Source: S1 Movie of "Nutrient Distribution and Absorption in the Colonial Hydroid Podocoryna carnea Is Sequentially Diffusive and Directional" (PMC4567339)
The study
The authors feed a single polyp of a living colony an artificial food pellet (egg white, brine shrimp cysts and albumin conjugated to Texas Red) and follow the fluorescent label through the colony. Polyps are connected by stolons, tubes whose fluid-filled lumen is lined with digestive cells.

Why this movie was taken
It shows a small part of the stolon network (the hydrorhiza) at 200X in an unmanipulated colony (strain P3). A closed stolon loop is joined by two segments at the upper right, towards the fed polyp (out of view), and two at the lower left, towards the colony periphery. The clip opens with a DIC image, then shows Texas Red fluorescence, then repeats the same sequence colour-coded for intensity; these colours are not separate markers. Images were taken at 6 per minute; the printed clock is hours:minutes:seconds after feeding. Scale bar 50 µm.

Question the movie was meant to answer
Where, when and in what form is labelled food seen in the stolon lumen and its lining after feeding, and does this differ between segments?

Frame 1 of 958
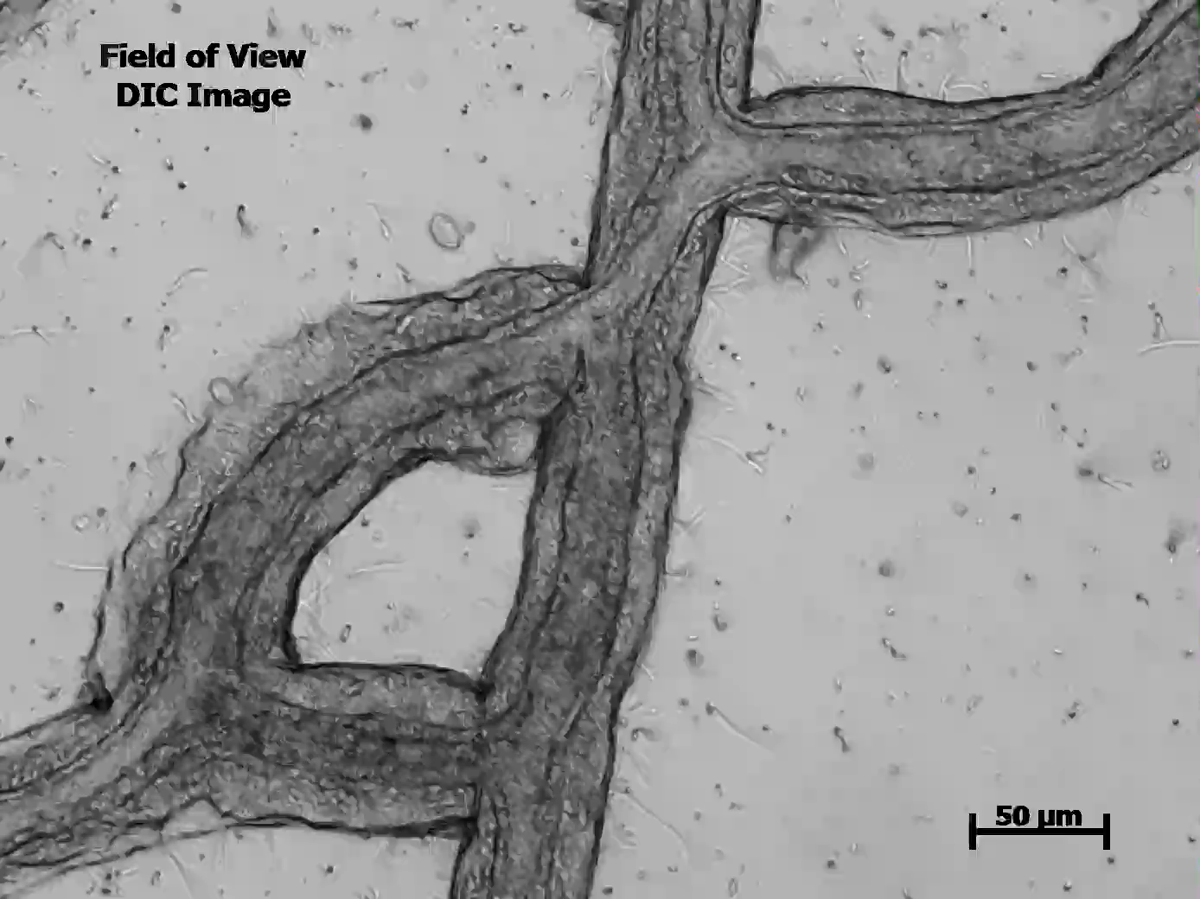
The hydrorhiza is the colony's shared gut: stolons join the polyps, so a meal caught by one can feed the others. Each stolon is known to have an outer epithelium within a thin chitinous sheath, a mesoglea, and an inner gastrodermis of digestive cells facing a fluid-filled lumen. In colonial hydroids, polyp contractions pump this fluid back and forth, flagella on the lining cells help stir it, and digestive cells take up food and finish breaking it down inside vesicles.

Here stolons roughly 50 µm wide have fused into a closed loop, with two segments leading toward the fed polyp and two toward the periphery. Lines parallel to the outer margins separate paler, granular flanks from a darker central band. The band follows the branches through the junctions, so the lumen is probably continuous and fluid arriving at the loop has alternative routes. DIC alone does not settle whether the lines mark the lumen edge or the mesoglea.

The tissue looks intact, but this still shows neither flow nor nutrient. Texas Red on albumin will report where the label goes, though not whether the protein is still whole. The test is whether it stays in the lumen or collects in lining cells, and whether segments differ.

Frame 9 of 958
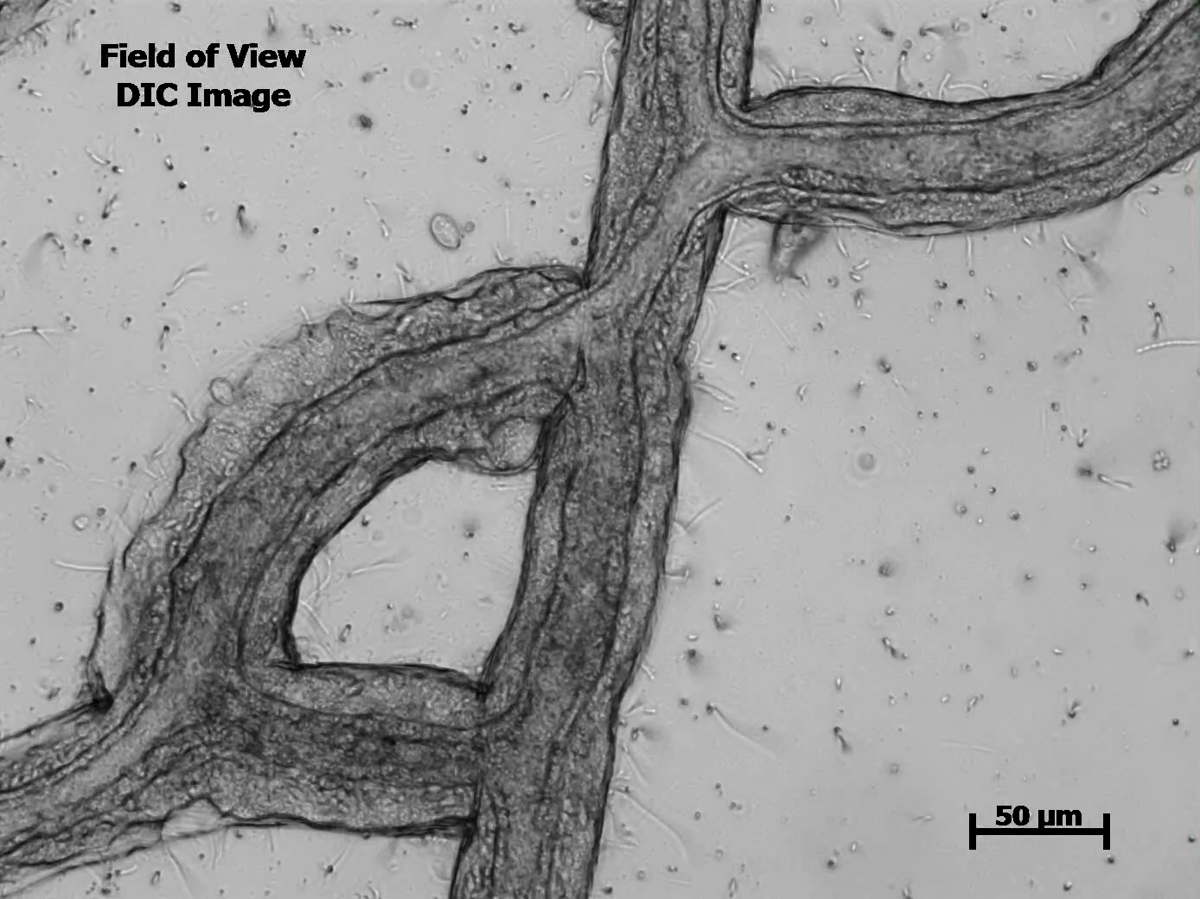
The stolons show no biological change: the walls, junctions and granules keep their positions, and the finer grain comes from the video encoding settling. This is most likely one DIC image held on screen, so the stillness doesn't mean that the gut fluid is at rest or that the stolons aren't contracting.

The clearer texture does matter for reading the label later. The central band is granular along its length, as the flanks are, and doesn't look like a clear fluid channel. A stolon is a tube seen from the side of its wall, so the band probably includes lining cells above and below the lumen as well as any fluid between them. Texas Red in the band could therefore lie in either place. Signal that shifts or disappears between images would favour material carried in the lumen, whereas spots that stay put and brighten would favour uptake by digestive cells.

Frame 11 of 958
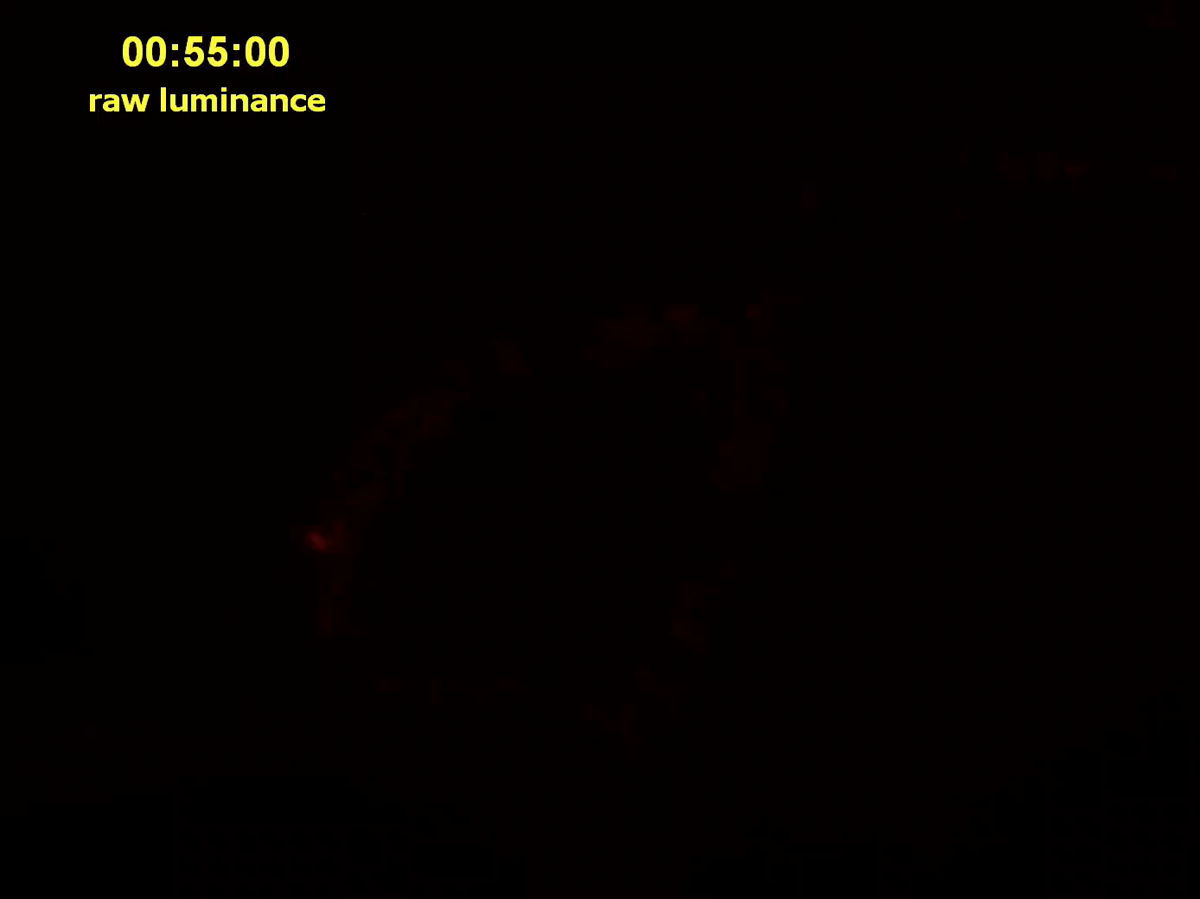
By 55 minutes after feeding, a weak Texas Red-range signal marks the loop, so a little labelled food has probably already travelled from the fed polyp through the shared gut. Arrival itself wasn't seen, and without a pre-feeding fluorescence image some of this could be tissue autofluorescence.

The signal is patchy around the loop, with one distinctly stronger spot in its outer curved arm and weaker patches in one segment toward the fed polyp. The two peripheral segments show almost nothing above background. Uneven spots would fit small food particles carried in the fluid, or digestive cells that have taken some up and hold it in vesicles; evenly dissolved label would be expected to fill the lumen more smoothly.

The lit loop does not line up exactly with the DIC stolons, so signal can't yet be assigned to lumen or lining. Differences between segments are tentative at this intensity.

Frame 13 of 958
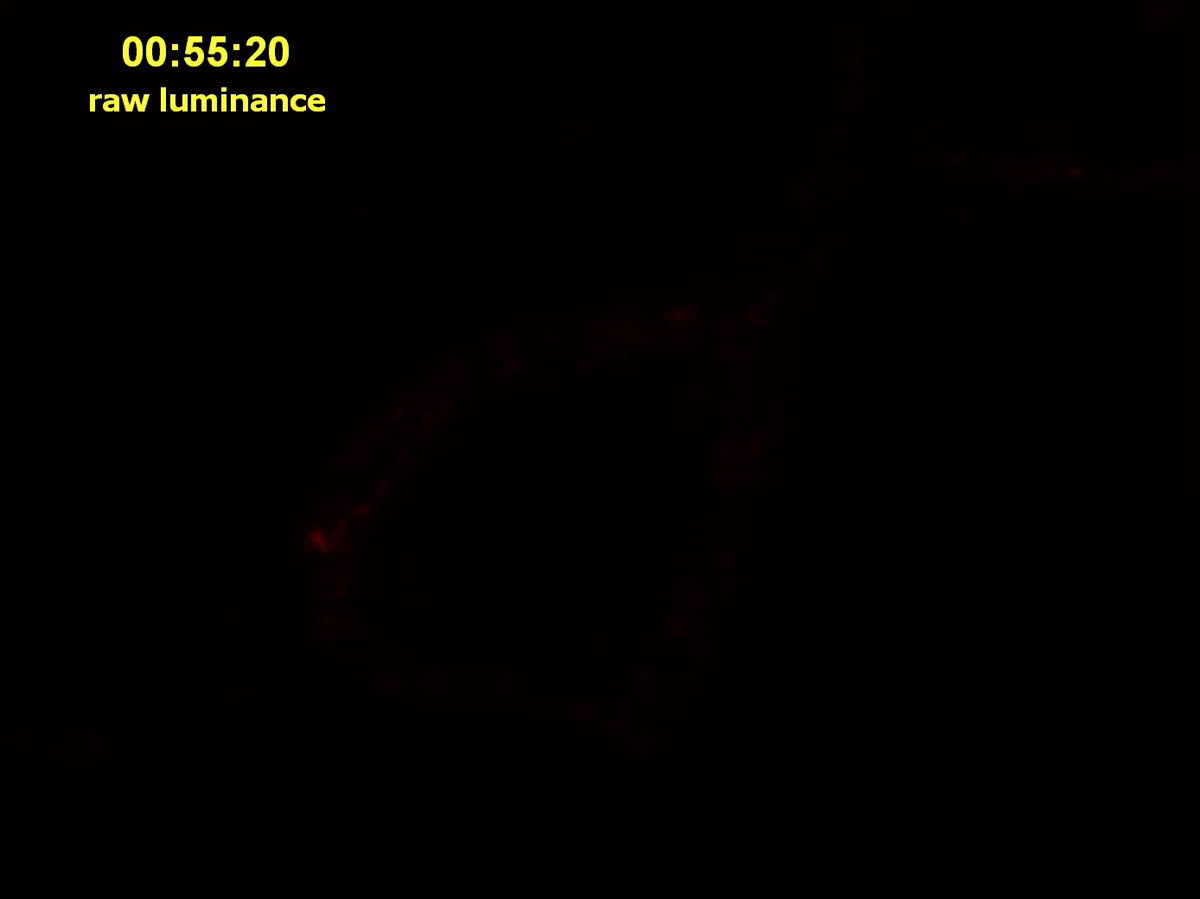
Over these 20 seconds, the stolon tissue seems to hold most of its visible label in place. The strong spot in the loop's outer arm and the main patches elsewhere keep their positions from image to image. Free particles in moving gut fluid would probably shift noticeably in 10 seconds, so the spots are more likely food held in vesicles of digestive cells or stuck to the lining. A pause in flow could look the same, and 20 seconds is too short to rule that out.

In the outer arm and near the junction toward the fed polyp, spots now form two rows with a dimmer strip between them. This fits label in the lining on either side of a lumen containing little label.

The second segment toward the fed polyp also shows a broken row of spots, and a faint patch marks one peripheral segment, so the earlier contrast between segments was overstated. As the encoding sharpened at the same time, this isn't evidence of new arrival or uptake.

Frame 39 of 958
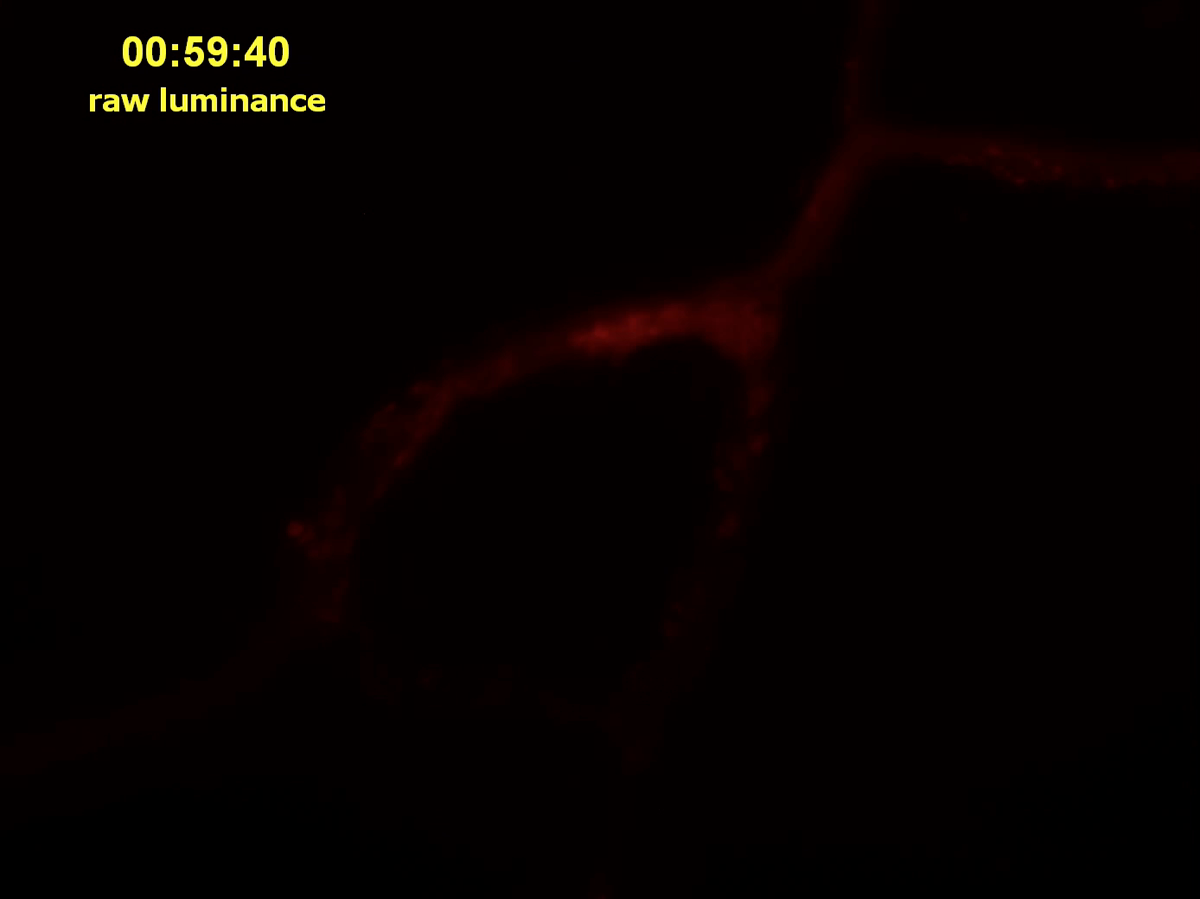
Labelled food is now reaching this part of the hydrorhiza through the shared gut fluid. For about three minutes the patchy signal barely changes. By 58:20 a clump of grains has appeared in the loop's upper arm, and by 58:40 grains brighten in one segment toward the fed polyp. At 59:20 the rest of the loop is still dim, yet by 59:40 a smoother glow spans both of those segments, their junction and the upper arm. So fast a continuous fill fits label dissolved or finely suspended in the lumen, probably driven in by polyp contractions; uptake by lining cells alone would hardly light the tube so evenly. Bright grains within the glow could be larger food particles or label held at the lining.

The routes differ: the peripheral segment off the outer arm glows faintly, while the lower arm and the other peripheral segment stay near background, so this pulse probably favours the outer arm.

The old outer-arm spot stayed in place, so it is probably held by tissue. With clear arrival only from 58:20, my reading of the 55-minute signal as food is less secure; autofluorescence remains possible.

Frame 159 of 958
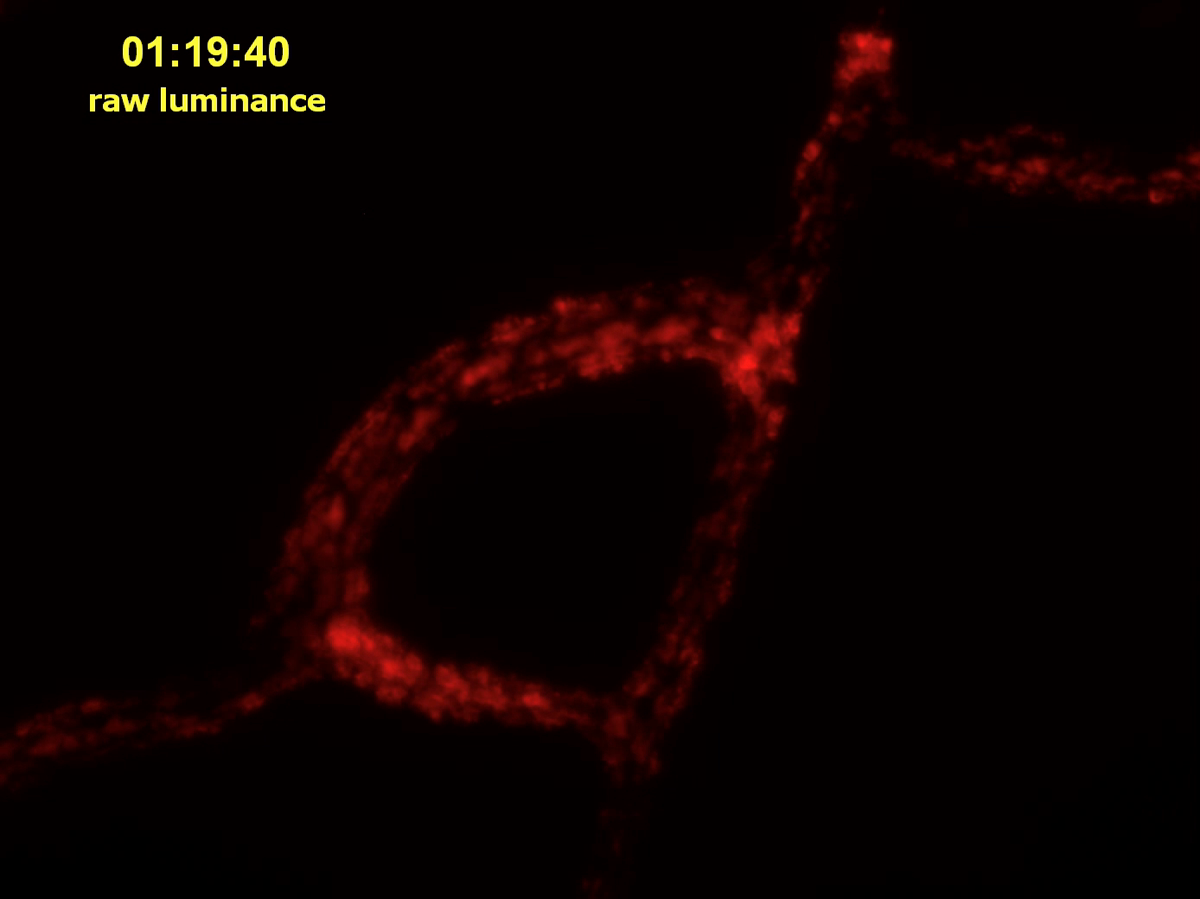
Labelled food now comes through in pulses, and each leaves more label in the stolon lining. The smooth glow has cleared by 1:00:00. It leaves a clump at the loop's upper junction, a compact spot in the arm opposite the outer arm, and two bright clumps in the peripheral segment off the outer arm, so food has passed the loop. The compact spot stays for almost nine minutes. At 1:02:20 further clumps reach the outer arm and the neck of that segment, and the lower arm is clearly labelled for the first time.

A dense mass appears at the junction toward the fed polyp at 1:06:40 and fills the joining segment and upper arm by 1:07:20, which fits delivery from the fed side. It lingers in the upper arm for almost six minutes. Then, between 1:14:00 and 1:14:40, a mass passes down the outer arm to the outer–lower junction, so flow there runs toward the periphery. That passage more than doubles the label in the lower arm, and most of the gain remains at 1:19:40.

What stays is granular, in broken rows with darker strips between them in places. This fits digestive cells taking food into vesicles, although particles stuck to their surface would look similar. The other peripheral segment remains faint.

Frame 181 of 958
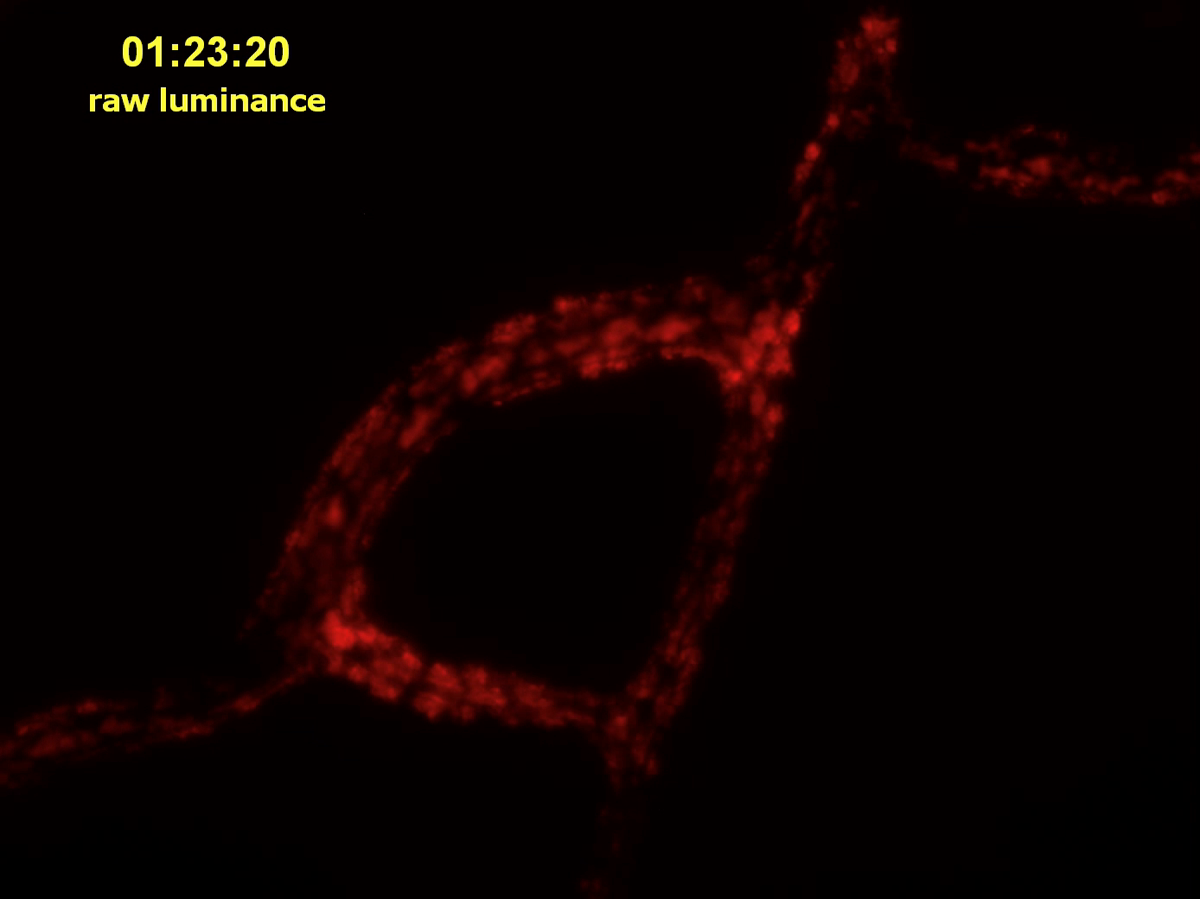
The lining is now holding food between pulses: no new mass of labelled fluid fills the loop in these nearly four minutes, and most spots keep both position and brightness. Loose particles would probably have been swept along or stirred by flagella, so this strengthens the case for label inside digestive-cell vesicles, or at least stuck to their surfaces. The lower arm stays bright and grainy, so much of its signal is probably retained label rather than fluid passing through, as I had suggested.

The clearest loss is at the junction of the outer and lower arms, where a smooth, rounded bright patch fades and leaves separate grains. The compact mass in the segment toward the fed polyp also loosens into spots. Both changes fit leftover lumen contents dispersing or being taken up, though a small shift in focus or in the tissue could contribute.

The peripheral segments still differ: one carries rows of spots, while the other remains faint, suggesting that less food has reached it or been kept there.

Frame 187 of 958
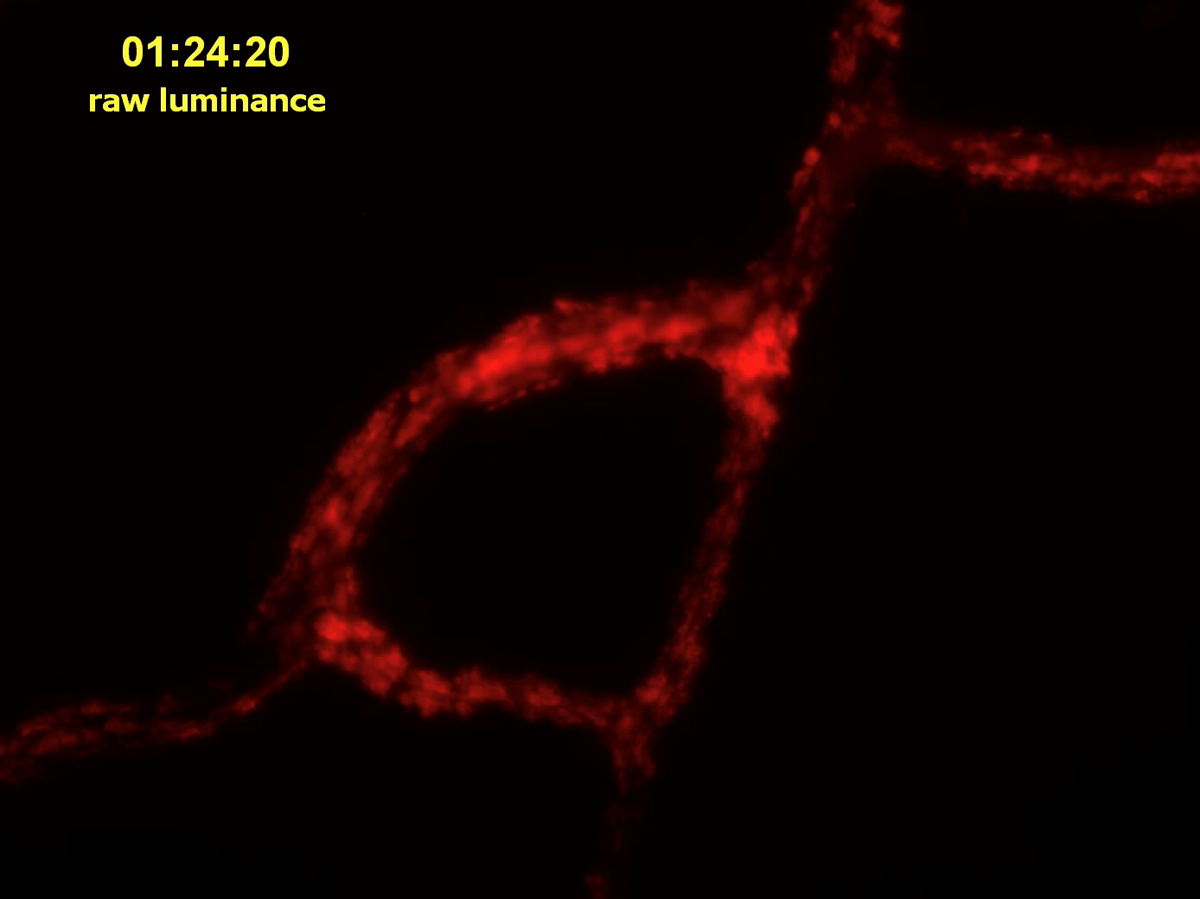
A new pulse of labelled food passes through the shared gut within a minute, showing how brief transport is compared with storage. By 1:23:40 a dense mass sits in the upper arm; by 1:24:00 what is probably the same mass lies about 30 µm farther toward the outer arm, and by 1:24:20 only a grainy glow remains. One segment toward the fed polyp also fills with a smooth streak at 1:24:00 that is largely gone 20 seconds later, which fits fast-moving lumen fluid, though its direction can't be told.

The mass could have broken up or been swept out; so rapid a loss is unlikely to be uptake alone. Fine rows of spots along the upper arm's inner edge reappear in place, supporting retention by the lining. The upper junction stays brighter, perhaps where slower flow traps food.

The lower arm and the arm opposite the outer arm now look narrower, with their rows of spots closer together, probably because the lumen has partly emptied. The peripheral segments barely change, so this pulse delivered little there.

